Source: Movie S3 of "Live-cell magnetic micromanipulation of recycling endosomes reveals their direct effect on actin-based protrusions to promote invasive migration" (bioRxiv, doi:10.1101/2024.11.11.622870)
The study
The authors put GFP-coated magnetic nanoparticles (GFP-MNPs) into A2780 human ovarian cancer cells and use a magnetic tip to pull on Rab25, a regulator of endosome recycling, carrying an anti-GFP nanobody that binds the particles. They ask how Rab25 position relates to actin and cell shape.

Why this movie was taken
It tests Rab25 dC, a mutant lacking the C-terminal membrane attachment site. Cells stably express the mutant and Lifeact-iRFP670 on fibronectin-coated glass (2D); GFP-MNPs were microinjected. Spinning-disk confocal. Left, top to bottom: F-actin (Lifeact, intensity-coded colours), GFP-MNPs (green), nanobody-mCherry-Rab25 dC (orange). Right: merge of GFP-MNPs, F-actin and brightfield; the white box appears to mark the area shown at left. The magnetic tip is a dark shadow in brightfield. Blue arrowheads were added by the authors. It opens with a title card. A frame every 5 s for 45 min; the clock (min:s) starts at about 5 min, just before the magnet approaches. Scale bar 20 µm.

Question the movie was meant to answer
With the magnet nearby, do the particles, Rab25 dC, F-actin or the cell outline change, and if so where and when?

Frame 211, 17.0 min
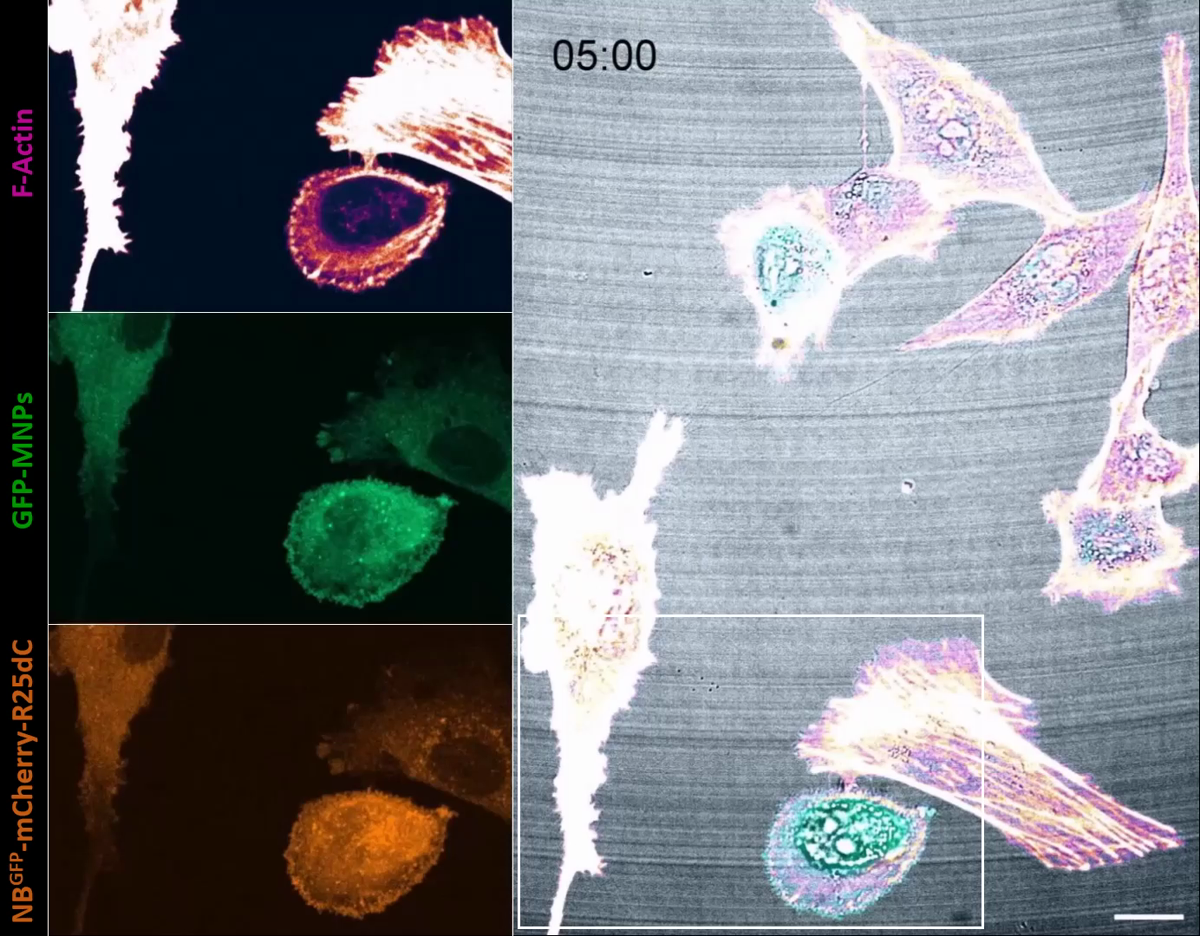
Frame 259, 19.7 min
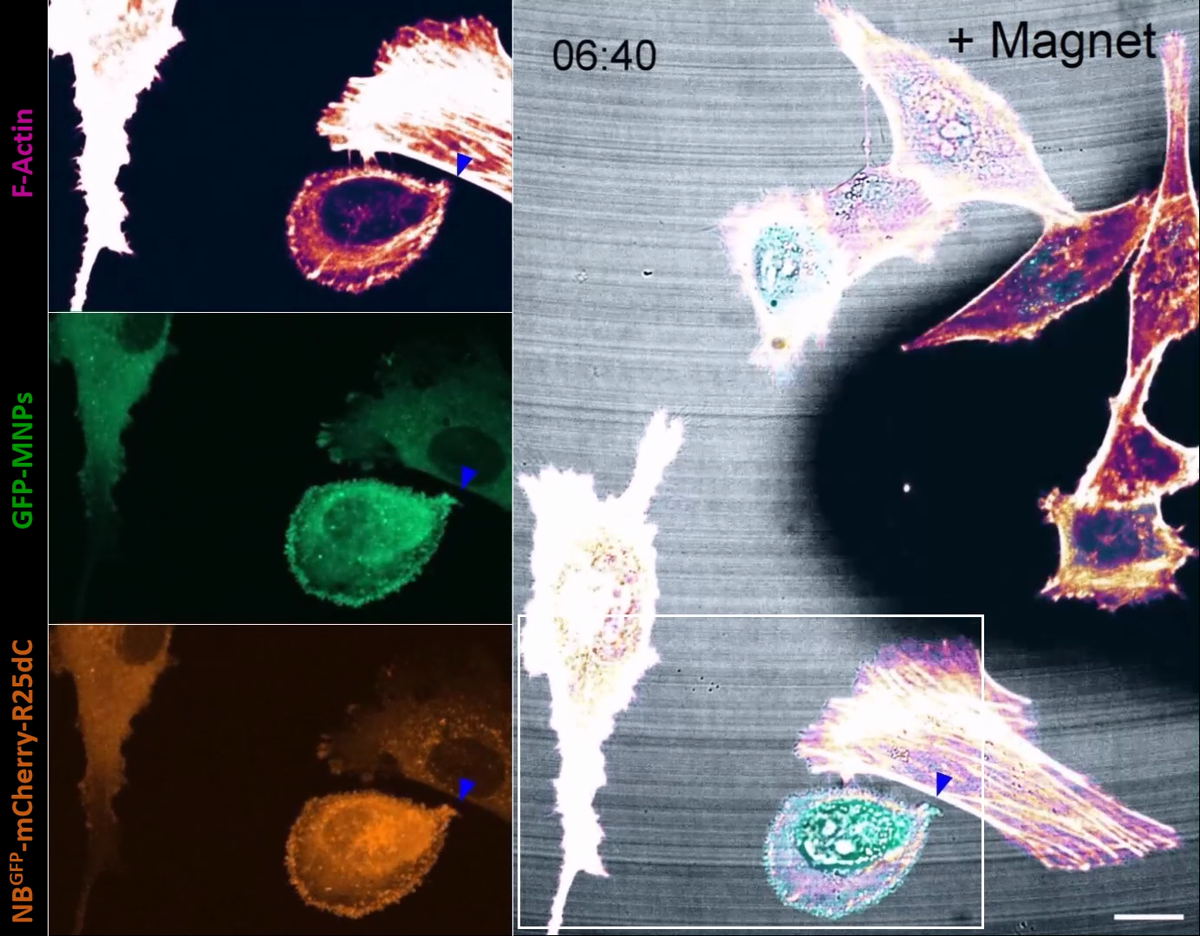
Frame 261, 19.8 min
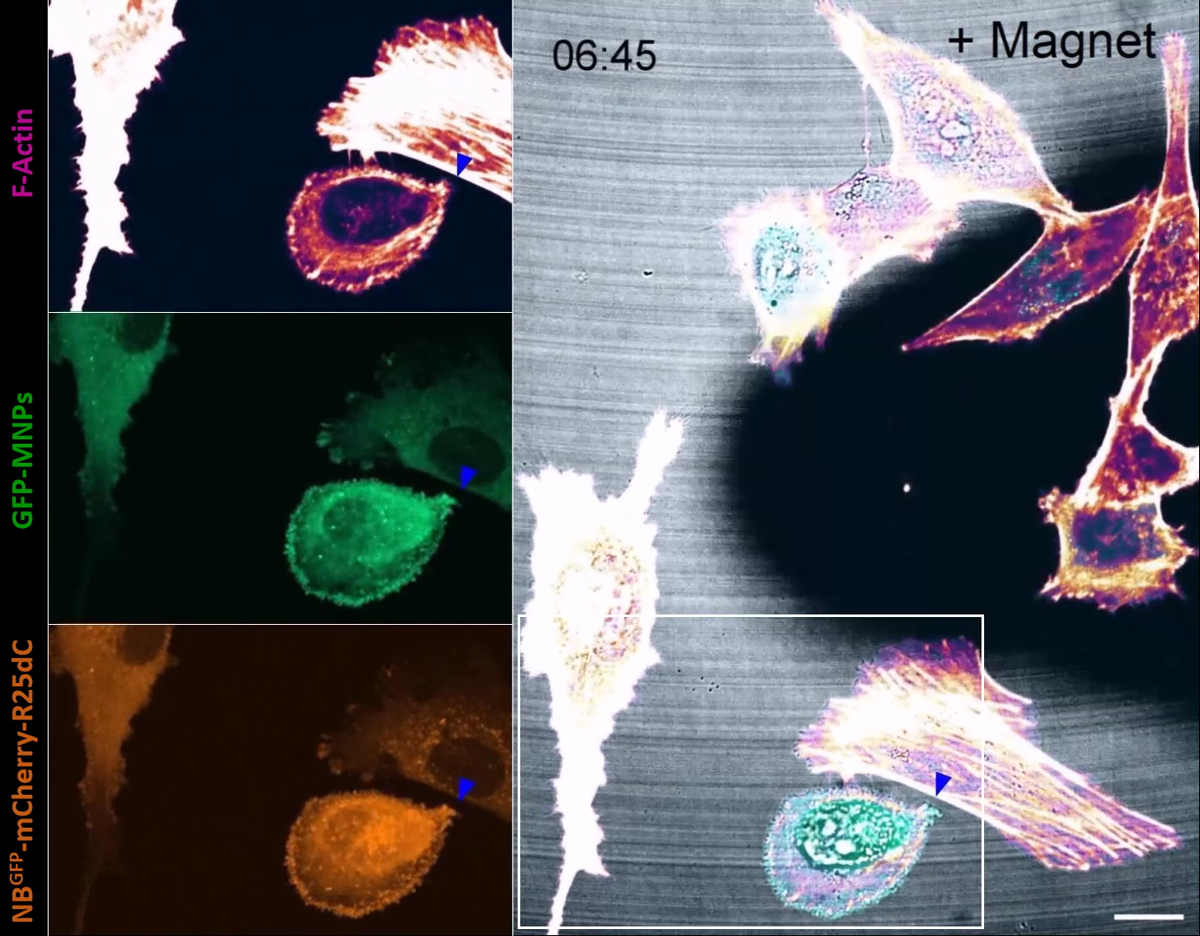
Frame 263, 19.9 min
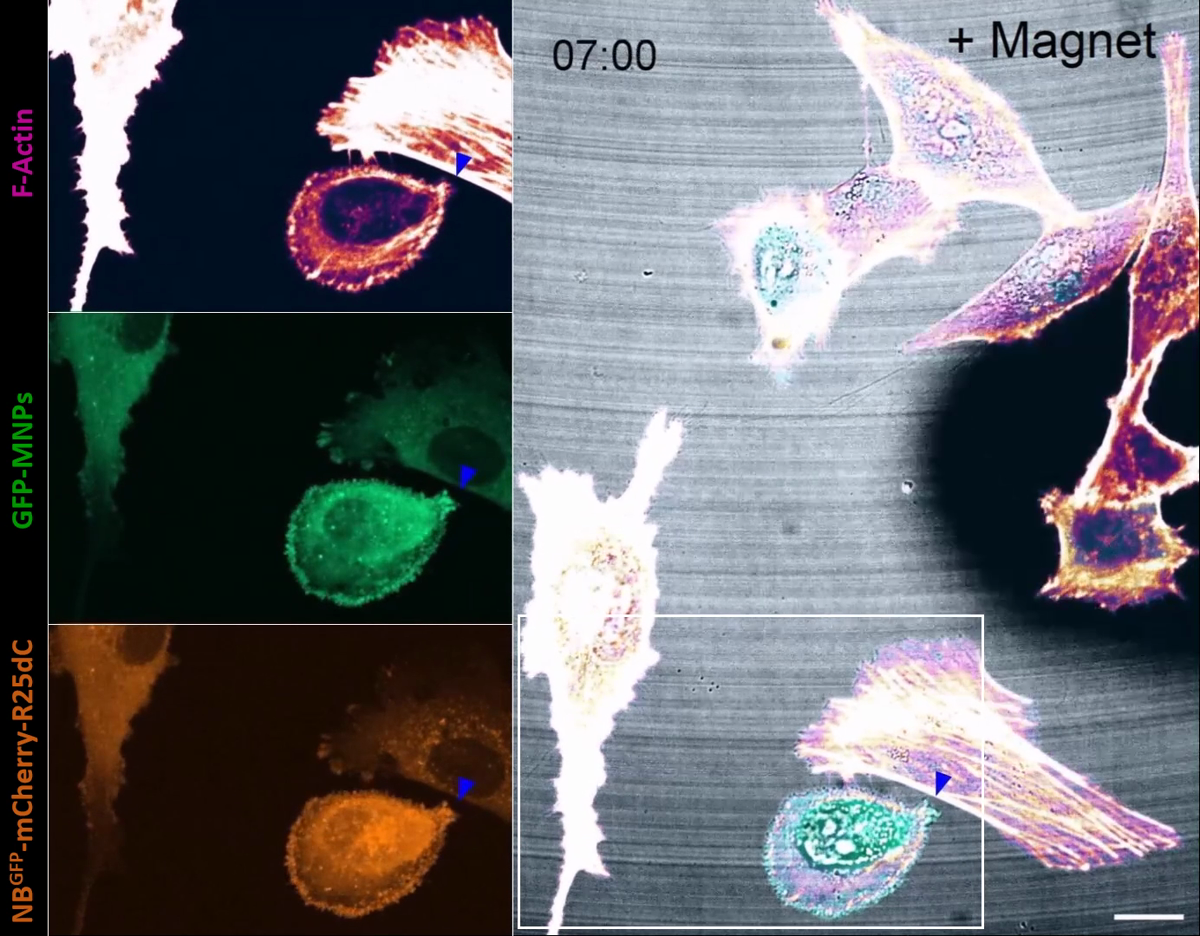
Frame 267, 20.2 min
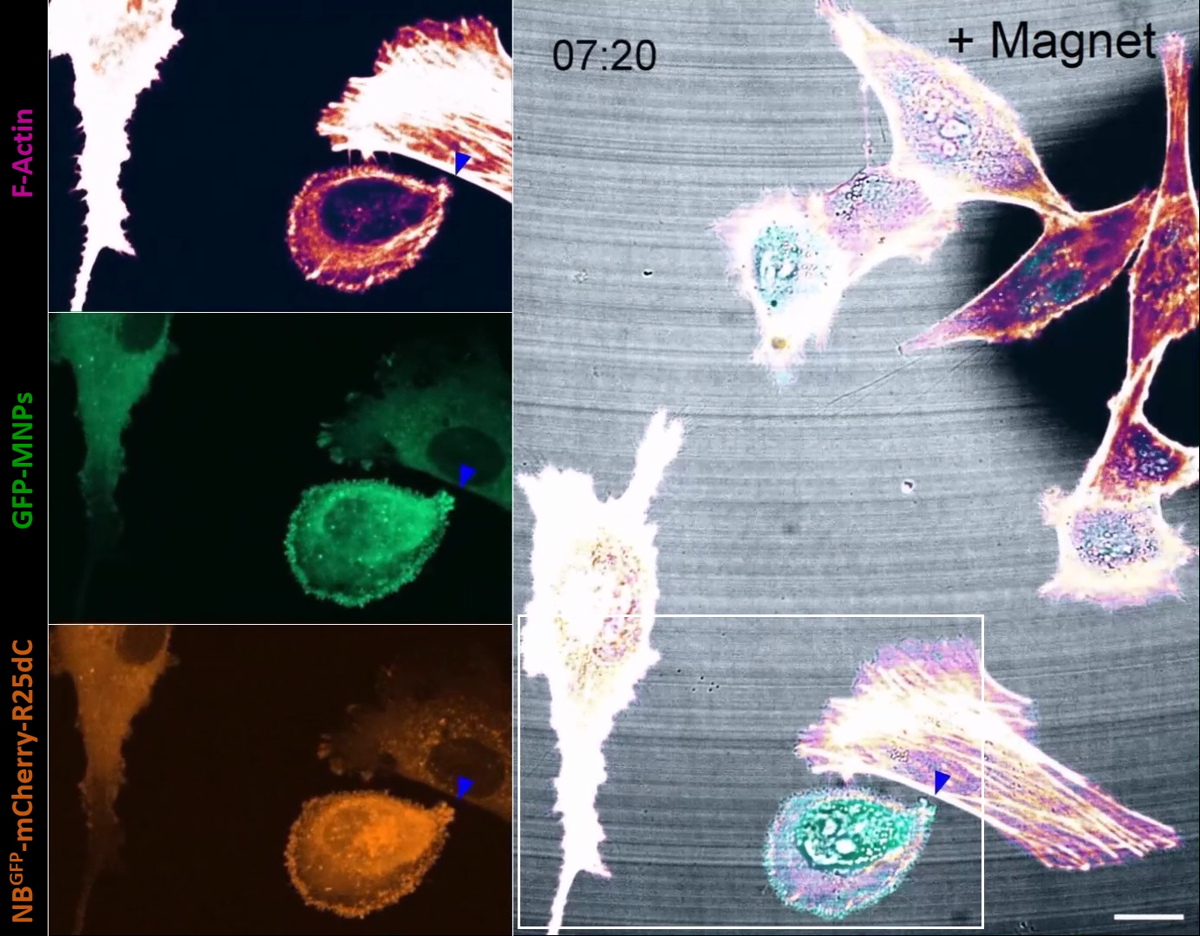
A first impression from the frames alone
A second particle-loaded cell appears to polarise its particles and broaden on the magnet side. Seen: at 05:00 this cell tapers and its GFP-MNP signal is mostly around the cell body. By about 13:35-23:35 it is broader and more four-sided. From about 34:05 its strongest diffuse particle signal lies on the side touching its group neighbour. When the tip shadow removes the brightfield haze at 50:30-50:35, a clear particle-bright zone remains beside that contact. The tip spent much of the movie on that side. Inference: this could be an unmarked second case of particle gathering with slow, broad edge spreading and no finger. My notes judged this outline only over seconds and missed the slow change. Focus, brightfield haze and saturated Lifeact are strong alternatives, and the Rab25 dC panel does not cover this cell.

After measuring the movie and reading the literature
Unmarked cell: particles face magnet, spreading does not
In one unmarked cell the magnetic particles are brighter on the side facing the magnet in a single frame without actin signal at 23:45, as the paper's known effect would predict, but the cell's free edges spread mostly away from the magnet and its particle-free neighbour's edge advanced as much, so a magnet-driven broadening is not shown.

What could not be tested comes first. This cell has no usable particle image before the magnet, no Rab25 dC panel and no shape baseline. Cause is therefore untested for everything below, and it is one cell in one movie.

The first reader suggested that the left-hand particle-rich cell of the upper group gathers particles on the magnet side and slowly broadens there. The first half is supported for one moment, the second is not.

Particles. In most frames saturated Lifeact hides the zone beside the neighbour. In one kept frame, 23:45, the Lifeact channel is blank, so the merge shows only particles and brightfield. Its colour follows the separate particle panel in the boxed area (r 0.89). This cell's signal rises toward the corner that faces the tip and touches the neighbour, and its centroid lies 2.0 um tip-ward. Four of five particle cells in that frame lean tip-ward; the far-left one leans away. The tip shadow was about 37 um off. The shadow frame at 50:35 shows a similar rise toward the contact. The reader's onset at 34:05 is not biological: the colour appears in one frame step as clipping vanishes, and the bright zone was present ten minutes earlier.

Magnetic gathering is the likely reason, because the authors report it in all microinjected cells within about 200 um, I measured it in Movie S1, and related particles do it elsewhere. Two measurements weaken this. The nucleus sits on the far side, so exclusion from it alone shifts the centroid. And the bright zone is still there at 49:40, after about 12 min with the visible tip mostly 97-158 um away, although relaxation should take seconds.

Shape. Fixed debris does not move. From 05:00 to about 49:30 the free edge facing away from the tip moved out 3.2-5.6 um, the free edge facing it only 0.6-1.5 um. The arc beside the junction advanced 5.3 um, but the same arc on the particle-free neighbour advanced 7.1 um. The perinuclear area moved 2.6 um rearward early on. This looks like spreading and contact remodelling (inference). Focus drift until 23:35 exaggerates it.

In the paper, Fig. 2 already reports dC gathering and protrusion in other cells, including non-responders, and Fig. S7C shows dC gathering without outgrowth in 3D. What is left as new is one unmarked example of gathering. I give 5% to broad magnet-driven spreading; raw full-field GFP and mCherry stacks, with a pre-magnet series, would decide it.

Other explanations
A) Static asymmetry from cell thickness and nuclear position, no magnetic gathering: about 25%. For: persistence at 49:40 with the tip remote; the particle-facing side is away from the nucleus; far-left cell leans away from the tip. Against: fine rise right up to the contact at 23:45; the top cell and boxed cell also lean tip-ward.
B) Gathering plus Rab25 dC-driven broad edge growth at the contact: about 7%. For: arc near the junction advanced 5 um while the tip was near, nuclear area moved rearward. Against: particle-free neighbour edge 7 um, free tip-side edge only 0.6-1.5 um, opposite edge 3-6 um; mCherry not shown.
C) Outline change wholly focus: about 3%. Focus drifts until 23:35 and resets, but edge shifts persist afterwards while fixed debris does not move.

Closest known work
Nearest: PMC12227070 (opened by search terms), the published source: same particle gathering in all microinjected cells and dC-promoted 2D protrusion; the passages read do not discuss this cell or broad spreading. Left as new: only one further, unmarked example of gathering. PMC7775457 (opened by search terms): particles carrying SOS1 gather at the tip-proximal membrane and partly relax on tip removal; other cargo and cells. PMC8471295 (opened by search terms): reversible redistribution of microinjected magnetoferritin in HeLa; no Rab25. PMC5006615 and PMC9965334: listing only.

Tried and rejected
My first draft called the particle asymmetry an artefact; frame 465 showed that was wrong. I also argued that merge cyan rising while panel GFP falls proves unmasking. The control failed: in the white box, pixels unclipped at 587->589 and 775->777 fell in cyan with the GFP (opposite sign in only 6% and 3%), so that argument is dropped; the timing conclusion rests on clipping and on frame 465. Random-forest unmixing: held-out r2 0.69-0.78 in unclipped pixels, unusable in clipped ones; its 'contact equals mid' at 49:40 disagrees mildly with raw cyan (59 v 54). Neighbour-corrected contact cyan is flat, 15-18, while the tip goes away, but doubles to 33 at frame 777 and returns to 18 at 785; sensitivity to relaxation was never shown, as the boxed cell did not relax either. Contact-line detection was unstable early. Mask area near the shadow (after 541) and S1 segmentation after about frame 400 are unreliable. The GFP centroid in frame 465 uses a single assumed tip point for all five cells. Nucleus tracking merges after frame 341.

